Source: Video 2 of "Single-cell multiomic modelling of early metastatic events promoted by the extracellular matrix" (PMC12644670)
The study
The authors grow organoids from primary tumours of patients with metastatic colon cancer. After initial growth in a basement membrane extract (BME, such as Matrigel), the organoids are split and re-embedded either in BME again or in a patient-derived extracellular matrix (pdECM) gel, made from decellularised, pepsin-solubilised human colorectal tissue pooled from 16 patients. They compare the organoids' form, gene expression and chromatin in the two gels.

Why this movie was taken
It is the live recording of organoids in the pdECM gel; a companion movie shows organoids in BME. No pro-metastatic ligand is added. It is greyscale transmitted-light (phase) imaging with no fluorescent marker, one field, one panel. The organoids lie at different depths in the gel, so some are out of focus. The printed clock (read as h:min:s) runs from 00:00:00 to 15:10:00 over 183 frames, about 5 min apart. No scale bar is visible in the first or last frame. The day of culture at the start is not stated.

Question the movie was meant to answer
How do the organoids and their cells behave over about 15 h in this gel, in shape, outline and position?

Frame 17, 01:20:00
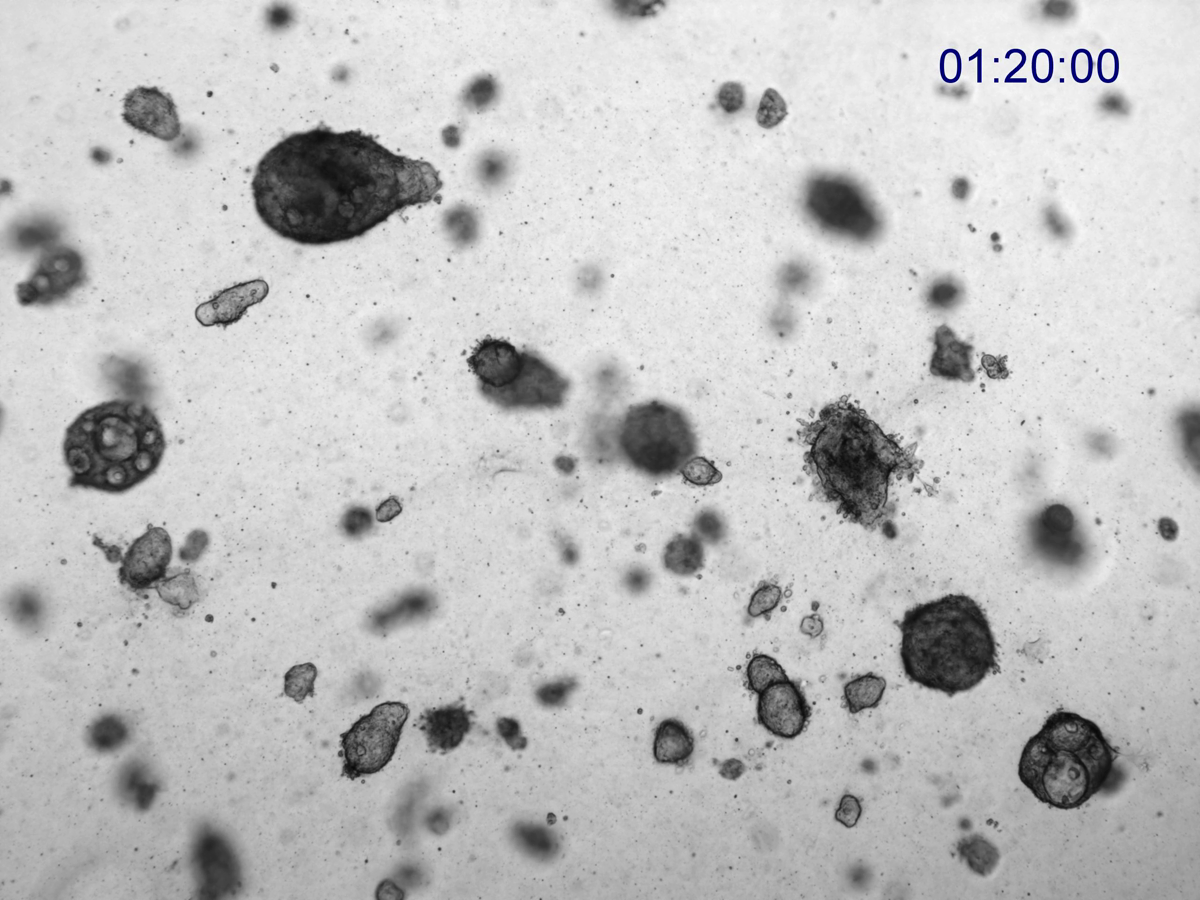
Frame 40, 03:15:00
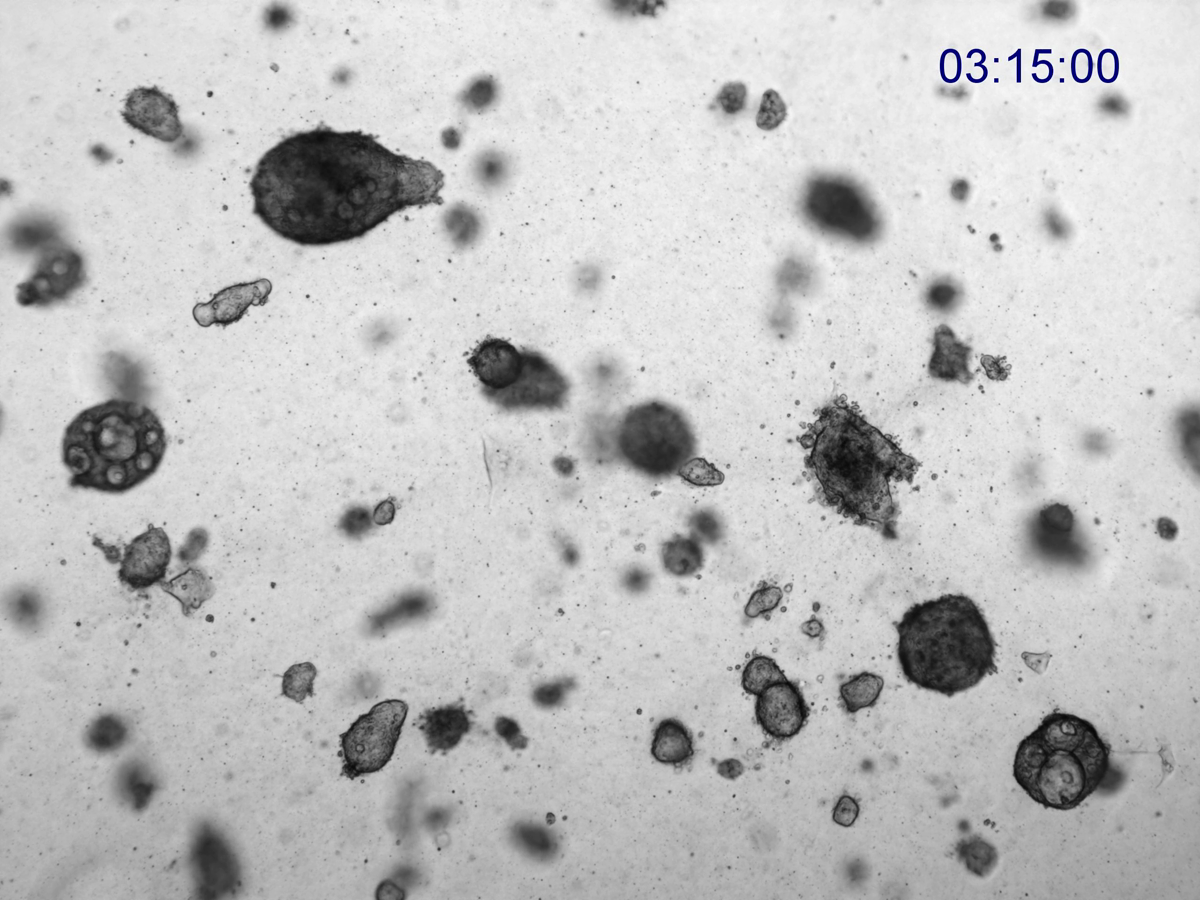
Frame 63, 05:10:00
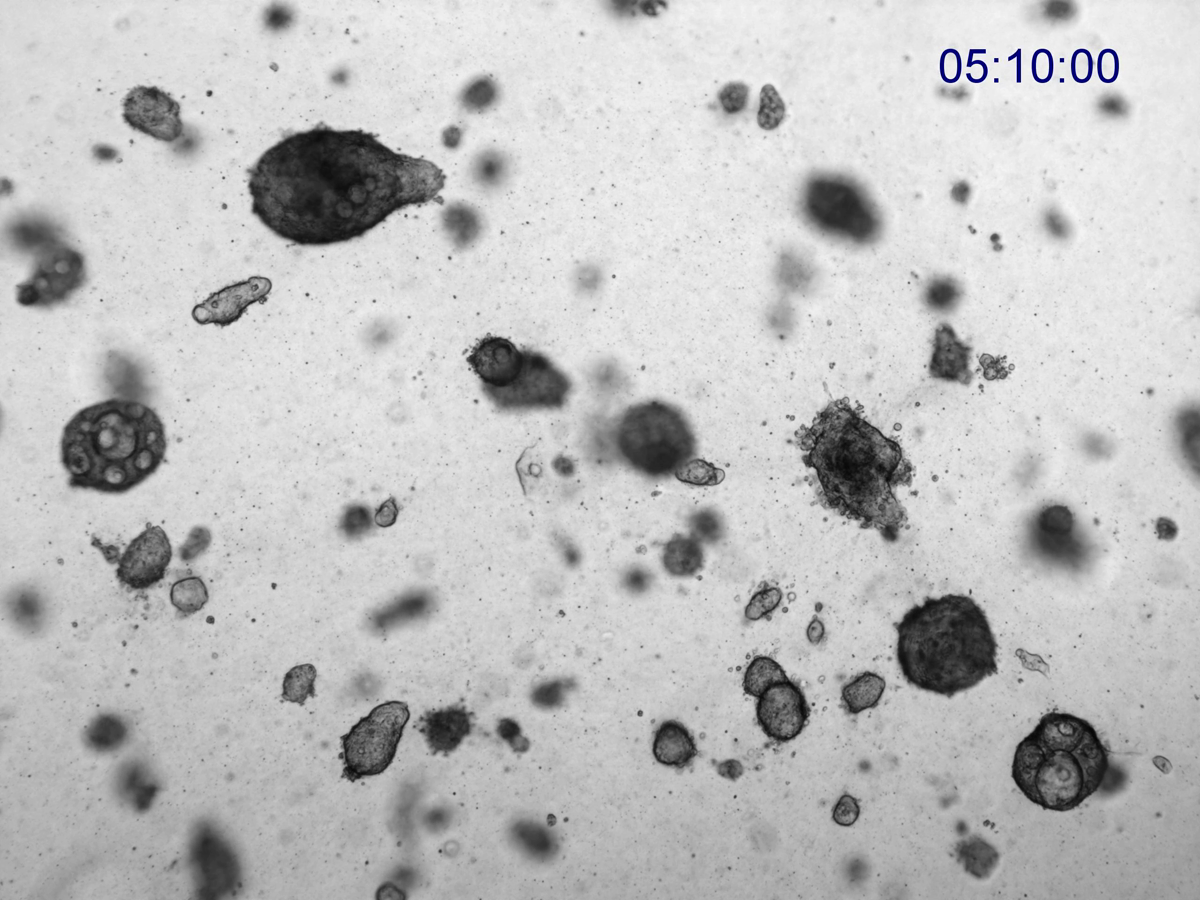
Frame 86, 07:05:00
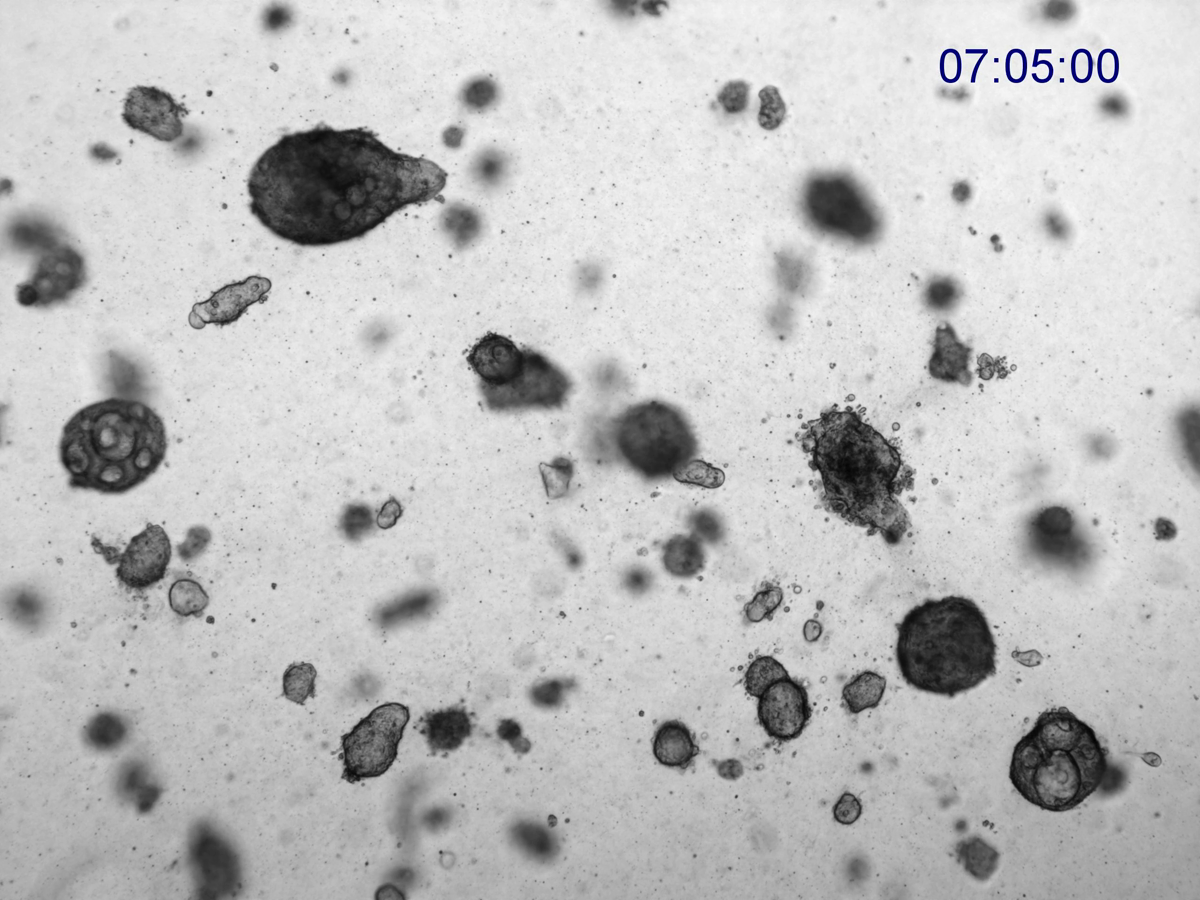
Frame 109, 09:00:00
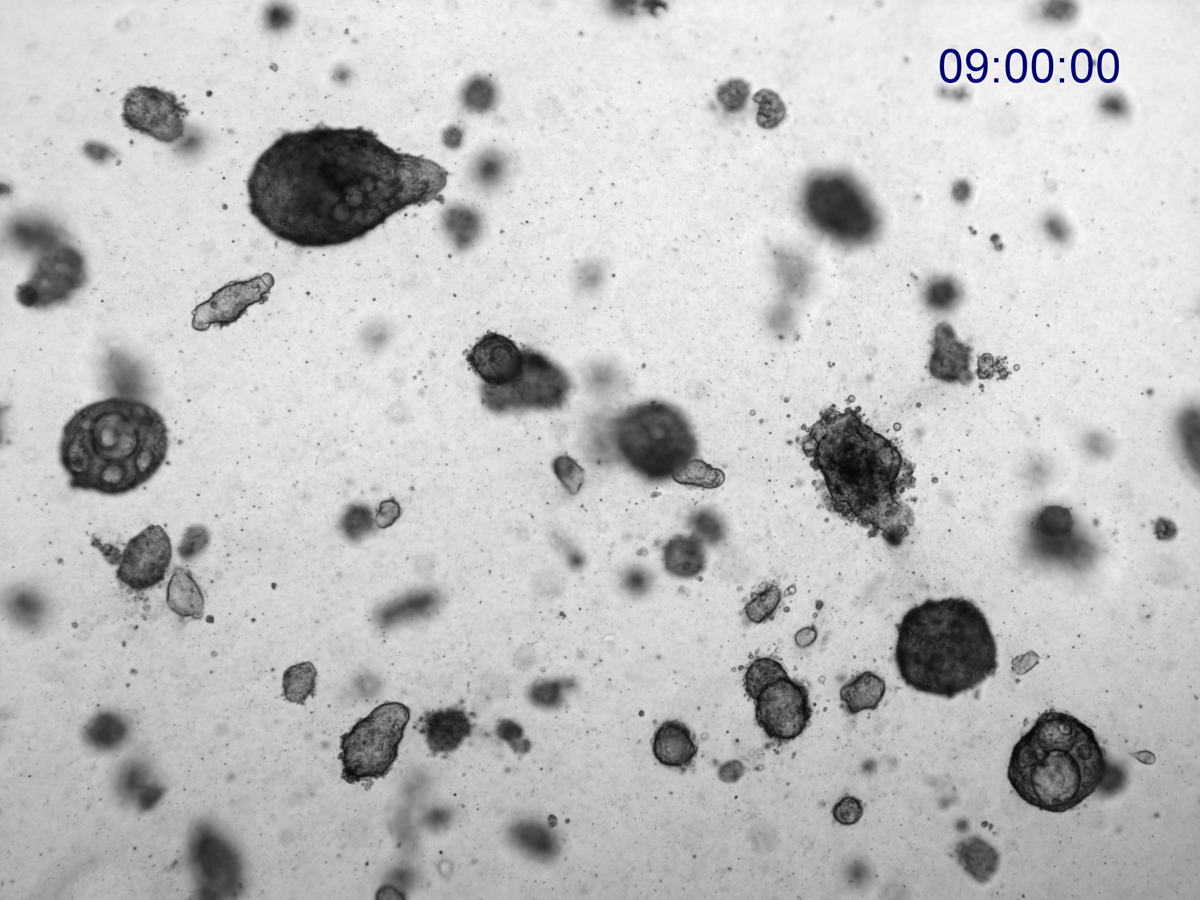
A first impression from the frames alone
A cell crawls off a lumen-bearing organoid, leaves a straight strand behind, comes back along that line and leaves again. Seen: a faint spread cell at the rim moves outward to about half an organoid diameter by 03:15 on a straight strand. It rounds after about 04:20 while the strand stays, returns along the strand's line by 07:05 to 09:00, then spreads and moves along and away from the rim to the end. Inference: the strand or the matrix track it marks may act as a reusable guide, so departure would be a round trip and not a one-way escape. The parent organoid keeps its lumens throughout, so if the cell came from it, single-cell release coexists with maintained epithelial polarity. The cell was first seen at the rim, so its origin is not proven.

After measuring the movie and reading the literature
Tethered cell leaves organoid, then draws partway back
In one cell of one movie, a cell at the edge of a colon cancer organoid moves out trailing a thin strand, lets go in front and rounds up, moves back to that strand, which then shortens into it, and finally leaves in a different direction without touching the organoid again.

This is one cell in one movie. No membrane label, force measurement or strand cutting exists, and a search for a physical link between cell and strand during the return came out negative at first. The event is real, but the 'reusable guide' reading does not hold up.

A thin, flat cell lies against the right rim of the multi-lumen organoid from the first frame, so its origin is not recorded. In three hours its body moves out about 32 px, a third of the organoid's width, and its broad rear narrows into a straight strand joined to the rim. The strand is therefore most likely made by the cell.

At about four hours the cell loses its forward spikes and rounds. Its return begins then, earlier than stated, and covers 33 px in 7.5 h, corrected for gel drift, at 21 degrees to the strand, converging on it from beside. In one cell that alignment could be chance.

The strand is more telling. Between frames 36 and 72 its texture slides 5.0-6.4 px towards the organoid in 9 of 9 settings, while 10 neighbouring gel bands move -1.8 to +1.4 px. When its organoid end comes off at frames 70-76 the sliding stops, and the strand then shortens into the cell until it is gone by about frame 115. A fixed matrix track would not slide or vanish. The second departure, after frame 152, runs roughly perpendicular to the old line at 12.7 px/h, so the line is not reused.

I favour a cell drawing back onto its own trailing process after its front let go, at even odds. Three results go against it. No link is detected in 4 of 4 windows at frames 54-73, although the same search finds it at frames 46-50. The return slows towards the strand, but a quadratic describes this as well as an exponential. And the cell speeds up again at frames 127-142. A parted remnant found again by crawling is the main rival. Membrane dye and laser cutting would decide.

The organoid keeps lumens, though their outlines change; polarity was not measured.

The paper reports single-cell dissemination and tip-like protrusions, and Fig. 2a shows a tethered body leaving an organoid; Fig. S7 shows only whole organoids. Return and strand uptake were not found there. Footprint retracing is published for Caco2 cells (PMC8257581), and uptake of fibroblast tracks for breast cancer cells (PMC10431708). Two other loose cells here did not do it, and the BME movie was only sampled. It is a modest new example of a known kind.

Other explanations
1) Cell-derived remnant, truly parted, then found again and crawled to or taken up. For: gap in 4 of 4 windows, rejoining at f73-76, late speed-up. Against: the cell is smooth and rounded with no new lamella seen while it returns. 0.3.
2) Reusable guide or fixed matrix track (first reader). For: cell converges on and joins the strand line. Against: strand slides 5-6 px while the gel does not, disappears during the return, and the second exit (1 of 1) is off axis. 0.06.
3) Chance turning that meets the strand. A heading within 29 degrees of one direction has about a 1 in 6 chance, so alignment in n=1 does not exclude it; the joining and shortening argue against. 0.08.
4) Gel drift: about 2-3 px against 33 px; rejected as the main cause.
5) Mitotic rounding: no division seen, rounded for about 6 h. 0.03.
Cell identity is untested. Methods add no stromal cells to the decellularised gel, so a tumour epithelial cell is likely.

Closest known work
Nearest opened: PMC8257581. MDCK and Caco2 colorectal cancer cells on printed lines reverse and run back over their own footprints. Same: colon cancer cells retrace their path. Different: flat confined lines, no tether, many cells.
PMC10431708 (opened): fibroblasts from a colon cancer leave membrane tracks that MDA-MB-231 cells adhere to, follow and engulf. Same: a cell-made strand is taken up. Different: anchored tracks from another cell type.
PMC4673294 (opened): colon cancer spheroids in collagen I release cells; no return found in the passages shown.
Search results only: PMC10165398, rounding of interphase cells on partial loss of adhesion; PMC6863396, rear retraction in 3D matrix.
Left as new: one example, in a patient organoid in human-tissue gel, of an outward cell drawing back to its own sliding strand, with the strand lost into it, before leaving on another axis.

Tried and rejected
Gel or stage drift as the cause. Fixed gel fibre: rejected by sliding in 9 of 9 settings against 10 gel bands. A detectable link at f54-73: searched and not found, with the link at f46-50 as positive control. Exponential relaxation as a specific signature: withdrawn, since a quadratic fits f55-127 as well (0.28 against 0.27 px) and the late speed-up breaks it. Repeats at other sampled organoid margins: none clear.

